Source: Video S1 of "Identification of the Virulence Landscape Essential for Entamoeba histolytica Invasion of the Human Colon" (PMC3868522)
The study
The authors compare two strains of the parasitic amoeba Entamoeba histolytica, HM1:IMSS (from a patient with amoebic dysentery) and Rahman (from a carrier without symptoms), in culture and when placed on pieces of human colon kept ex vivo. They examine the tissue by histology and compare gene expression in the two strains.

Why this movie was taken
It is a live check that accompanies the fixed-tissue histology. Only the Rahman strain is filmed, after 7 h of incubation with a human colon explant; the amoebae (trophozoites) had been added to its luminal, mucus-covered face. They were stained with a red cell tracker, shown here in grey; the tissue carries no label mentioned in the paper. Two-photon microscopy, excitation 820 nm, detection 570–610 nm; single xy images, each taking 6.71 s to acquire. One panel, 8 frames. The interval between movie frames, the depth of each frame and the scale are not given, and no clock or scale bar is visible in the frames supplied.

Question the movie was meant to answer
What condition are the Rahman trophozoites in after 7 h on the explant, judging by their shape and behaviour?

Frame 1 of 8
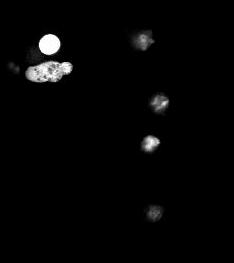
Entamoeba histolytica trophozoites live in the colonic lumen on the mucus gel, feeding by phagocytosis. To invade, a trophozoite must adhere, break down mucus with secreted enzymes such as cysteine proteases, and crawl into the tissue. In other studies, crawling relies on actomyosin contraction that raises internal pressure and pushes out blebs, where membrane detaches from cortex and cytoplasm flows in. The movie asks whether Rahman amoebae, from a symptomless carrier, keep that machinery working after 7 h on the explant. Only the tracker-loaded amoebae are visible; the mucus and epithelium are dark, so contact with either cannot be judged.

The population already looks mixed. One trophozoite is elongated, with a rounded lobe at one end that is probably a bleb-like pseudopod, and dark holes in its dye-filled cytoplasm fit the vacuoles of a feeding amoeba. That argues for an intact, polarised cell, though one image cannot show movement. Its neighbour is a smooth, saturated sphere, so it lacks polarity: resting, stressed or dying are all possible. Four compact, rounded bodies farther away hold dimmer, patchy dye. They may be damaged cells that have lost tracker, or cells cut near their edge or lying deeper, since depth is unknown.

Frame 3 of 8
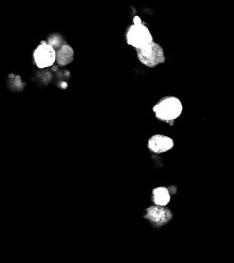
The trophozoites mostly look rounded and compact, with little sign of sustained crawling. The four dim bodies are replaced by bright, larger cells at or near the same sites, but not in step: in frame 2 three have brightened while the lowest has faded, and by frame 3 all four sites hold bright cells. Preloaded tracker should not rise like this inside a cell, so these amoebae have probably come into the focal plane at different moments, although some may also have moved. That weakens my suggestion that the dim bodies had lost dye; out-of-focus or edge-cut cells fit better. Several amoebae not seen before join them.

Several amoebae carry one short knob, which could be a bleb that starts a pseudopod or surface blebbing in a stressed cell; a single view cannot separate them. The elongated trophozoite is already gone in frame 2, where only a dim body lies near its former site, with faint bodies and a small bright bead there in frame 3. It probably left the plane, but crawling off, rounding up or breaking apart remain possible. Two amoebae touch or overlap, but engulfment cannot be inferred.

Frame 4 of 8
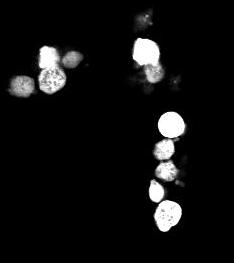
The trophozoites still look mostly rounded, and nothing here demonstrates directed crawling. If the large bright cell of the upper pair and the large one below it are the same individuals as before, both have shifted about two-thirds of a cell diameter in the same direction. A shared shift suggests local drift of tissue or mucus rather than two amoebae steering independently, but the left cluster's outlying amoeba moved only about half as far, and the lower file can be matched with either a small or a similar shift. The carrying movement was therefore not uniform, and some individual movement remains possible. Both large cells have also lost their knobs, and the lower is now a smooth sphere. A bleb can retract as actomyosin cortex rebuilds beneath its membrane, but the knobs may simply have left the plane.

Shape change has not clearly stopped everywhere: one amoeba tapers to a point and a larger one bears a broad lobe, possibly a pseudopod, a trailing end or a passive deformation. Many small dark holes in several cells fit vacuoles within dye-retaining cytoplasm, arguing against wholesale lysis. Five amoebae now form a close file, probably held by an unlabelled mucus strand or tissue fold.

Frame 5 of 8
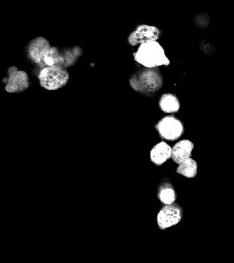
The Rahman trophozoites still deform, but mostly where they sit, and none clearly crawls away. The large sphere in the file stays near its former place and now bears a small pointed nub, while the large bright cell above it has a short tapered projection on either side. The leftmost amoeba, nearly round before, carries several small rounded lobes. Lobes on several sides of a cell would fit blebs raised by cortical pressure without one dominant front, so little net travel would follow. Stress blebbing, or a new optical slice through existing lobes, remains possible.

Focus has probably changed again, because bright cells appear in the upper part of the file and one bright amoeba at left gives way to dimmer bodies. The middle of the file is now a touching trio whose members I cannot match to earlier cells, so neither rearrangement nor engulfment is established. The holes in a newly visible elongated cell are larger, probably big vacuoles within dye-retaining cytoplasm.

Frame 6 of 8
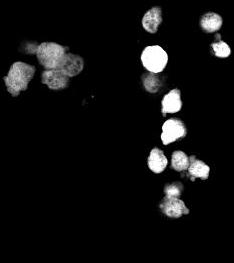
The Rahman trophozoites keep remodelling their surfaces, and most largely hold their places, which fits a cortex that still contracts but does not sustain one leading front. If neighbours in the file are matched by position, the large bright cell with two tapered projections has become a smooth sphere, while the two round cells farther down have gained lobes, the smaller one also a thin tail. A smooth outline is therefore probably a passing state in some cells, not proof of death.

One amoeba may have moved on its own. The vacuolated cell that touched the large bright cell is now a compact half-moon, separated from it by a clear gap; if it is the same individual, their centres have parted by more than half a cell diameter. Crawling, a local pull or a replacement cell could each explain this.

Small rounded knobs stud the right-hand member of the trio and both sides of the lowest amoeba. They are probably blebs, but could also reflect stress. Two faint bodies beyond the file are now bright, so the focal depth has changed again and some lobes may only have come into view.

A gap now separates the trio's left and middle cells, so contact there was not lasting engulfment. Their centres are no farther apart than before, so slimmer profiles, not travel, opened it.

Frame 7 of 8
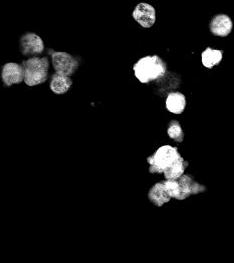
The Rahman trophozoites keep cycling between rounded and lobed shapes, which fits a contractile cortex that lets blebs form and then pulls them back. If neighbours are matched by position, the large smooth sphere has regained small bumps and a lobed flank, while the amoeba below it has lost its lobe and thin tail and rounded up. Opposite changes in adjacent cells need no common cause, but one new focal level could reveal lobes on one cell and hide them on the other. The uppermost amoeba now shows large dark patches, probably vacuoles, inside well-retained dye.

The pair at the edge of the field gives better evidence of individual movement. Its lobed member appears to have swung about one cell width past its round partner, losing the pale knob that pointed toward it. Whole-field drift would carry both the same way, so the lobed cell either crawled or was pulled locally, if the match holds.

Lower in the file, amoebae are packed into a touching, overlapping clump, some with short knobs and one tapering outward. Its largest member has the size of the lobed cell above, which would have had to travel about one cell diameter, but lies nearer the trio's former left cell, so its identity is open. The clump could reflect local crawling, mucus pulling cells together or stacking in depth; neither engulfment nor directed migration is shown.

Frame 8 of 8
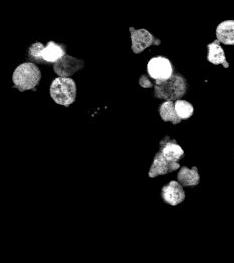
The Rahman trophozoites still reshape individually, so their actomyosin cortex probably remains active in at least some of them. If neighbours are matched by position, the uppermost amoeba has gone from rounded to three-cornered, with a pale rounded knob on a narrow neck and a smaller knob on another corner, while the large lobed cell below it has smoothed into a sphere again. The uppermost cell also lies about one cell diameter nearer the sphere's level than before. Its similar large vacuoles favour the same amoeba having moved, by crawling or by a local pull, but another cell may have replaced it.

The lobed amoeba at the field's edge has lengthened, with a clear knob at its free end and a stub against its round neighbour. Knobs pointing in different directions fit blebs without one settled leading front, although stress blebbing would look similar.

The lower clump has loosened, with two amoebae now distinct from a tapered, overlapping pair, so that packing was probably not wholesale engulfment. A dim vacuolated cell becoming clearer beneath the sphere points to another depth change.

Overall, many trophozoites after 7 h retain dye and vacuoles and some still deform, which argues against general lysis. Short individual displacements are possible, but neither sustained crawling nor tissue entry is shown, and long-term health remains uncertain.

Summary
Entamoeba trophozoites are known to explore with pseudorandom blebs before growing a pseudopod, and to crawl by actomyosin-driven pressure (PMC11302856); they feed through vacuoles. The frame interval is unknown, so I time events by frame, after 7 h on the explant. In frame 1, one elongated, vacuolated amoeba carried a rounded lobe beside a smooth sphere; by frame 2 it was gone. More amoebae came into view until frame 5. By frame 4, most cells in view were rounded, with five in a file. In frames 5–8, lobes, points and knobs differed between views, apparently within some cells. Matched by position, the large bright amoeba was tapered in frame 5, smooth in frame 6, bumpy in frame 7 and spherical in frame 8; the uppermost rounded amoeba of frame 7 was three-cornered with knobs in frame 8. A cortex that still contracts without keeping one front could explain this. Most cells stayed near their places, but a few probably moved about a body width relative to neighbours. Changing depth, uneven drift and uncertain matching limit how much of this is active behaviour.

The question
The movie answers partly. Many Rahman trophozoites appear structurally intact after 7 h, retaining tracker around vacuole-like holes (frames 1, 4, 5, 7 and 8), which argues against general lysis. Most are rounded or short-lobed rather than elongated. Some probably still deform, best supported by frames 6–8, where total dye-filled area was steady yet neighbours changed in opposite ways. An amoeba at the field's edge swung about one cell width past its partner (frames 6–7), and the uppermost vacuolated cell apparently left its neighbour and came partly back (frames 5–8). They therefore seem partly active, with short displacements possible, but no cell shows sustained crawling or tissue entry. Dye retention is not a viability test, and stress blebbing, local pulling or new optical sections could imitate activity. Without the interval, depth, tissue signal or an HM1:IMSS comparison, neither speed nor strain-specific weakness can be judged.

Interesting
First, several amoebae carry knobs on more than one side (frames 5, 6 and 8). They may build blebs without settling on a front, or be stressed. Confidence is moderate for the shapes, low for the cause. Fast z-stacks with labelled actin and a death dye, with and without myosin inhibition, would test this.

Second, amoebae repeatedly lie in a file and a separate cluster, with empty space between (frames 4–8), and a pair at the field's edge joins them from frame 5. Mucus strands, tissue folds or mutual adhesion could hold them. The arrangement is clear, its cause unknown. Labelling mucus and epithelium, then loosening mucus enzymatically or blocking the Gal/GalNAc lectin, could separate these.

Third, a small tracker-positive speck lies apart from the left cluster in frames 5, 6 and 7, with a faint smear beside it in frame 6, and a short row of four lies there in frame 8. They could be shed cell fragments or vesicles, free dye debris, or one moving particle. Confidence in an amoebic origin is low. Membrane labelling and volumetric tracking, with a dye-only control, would help.

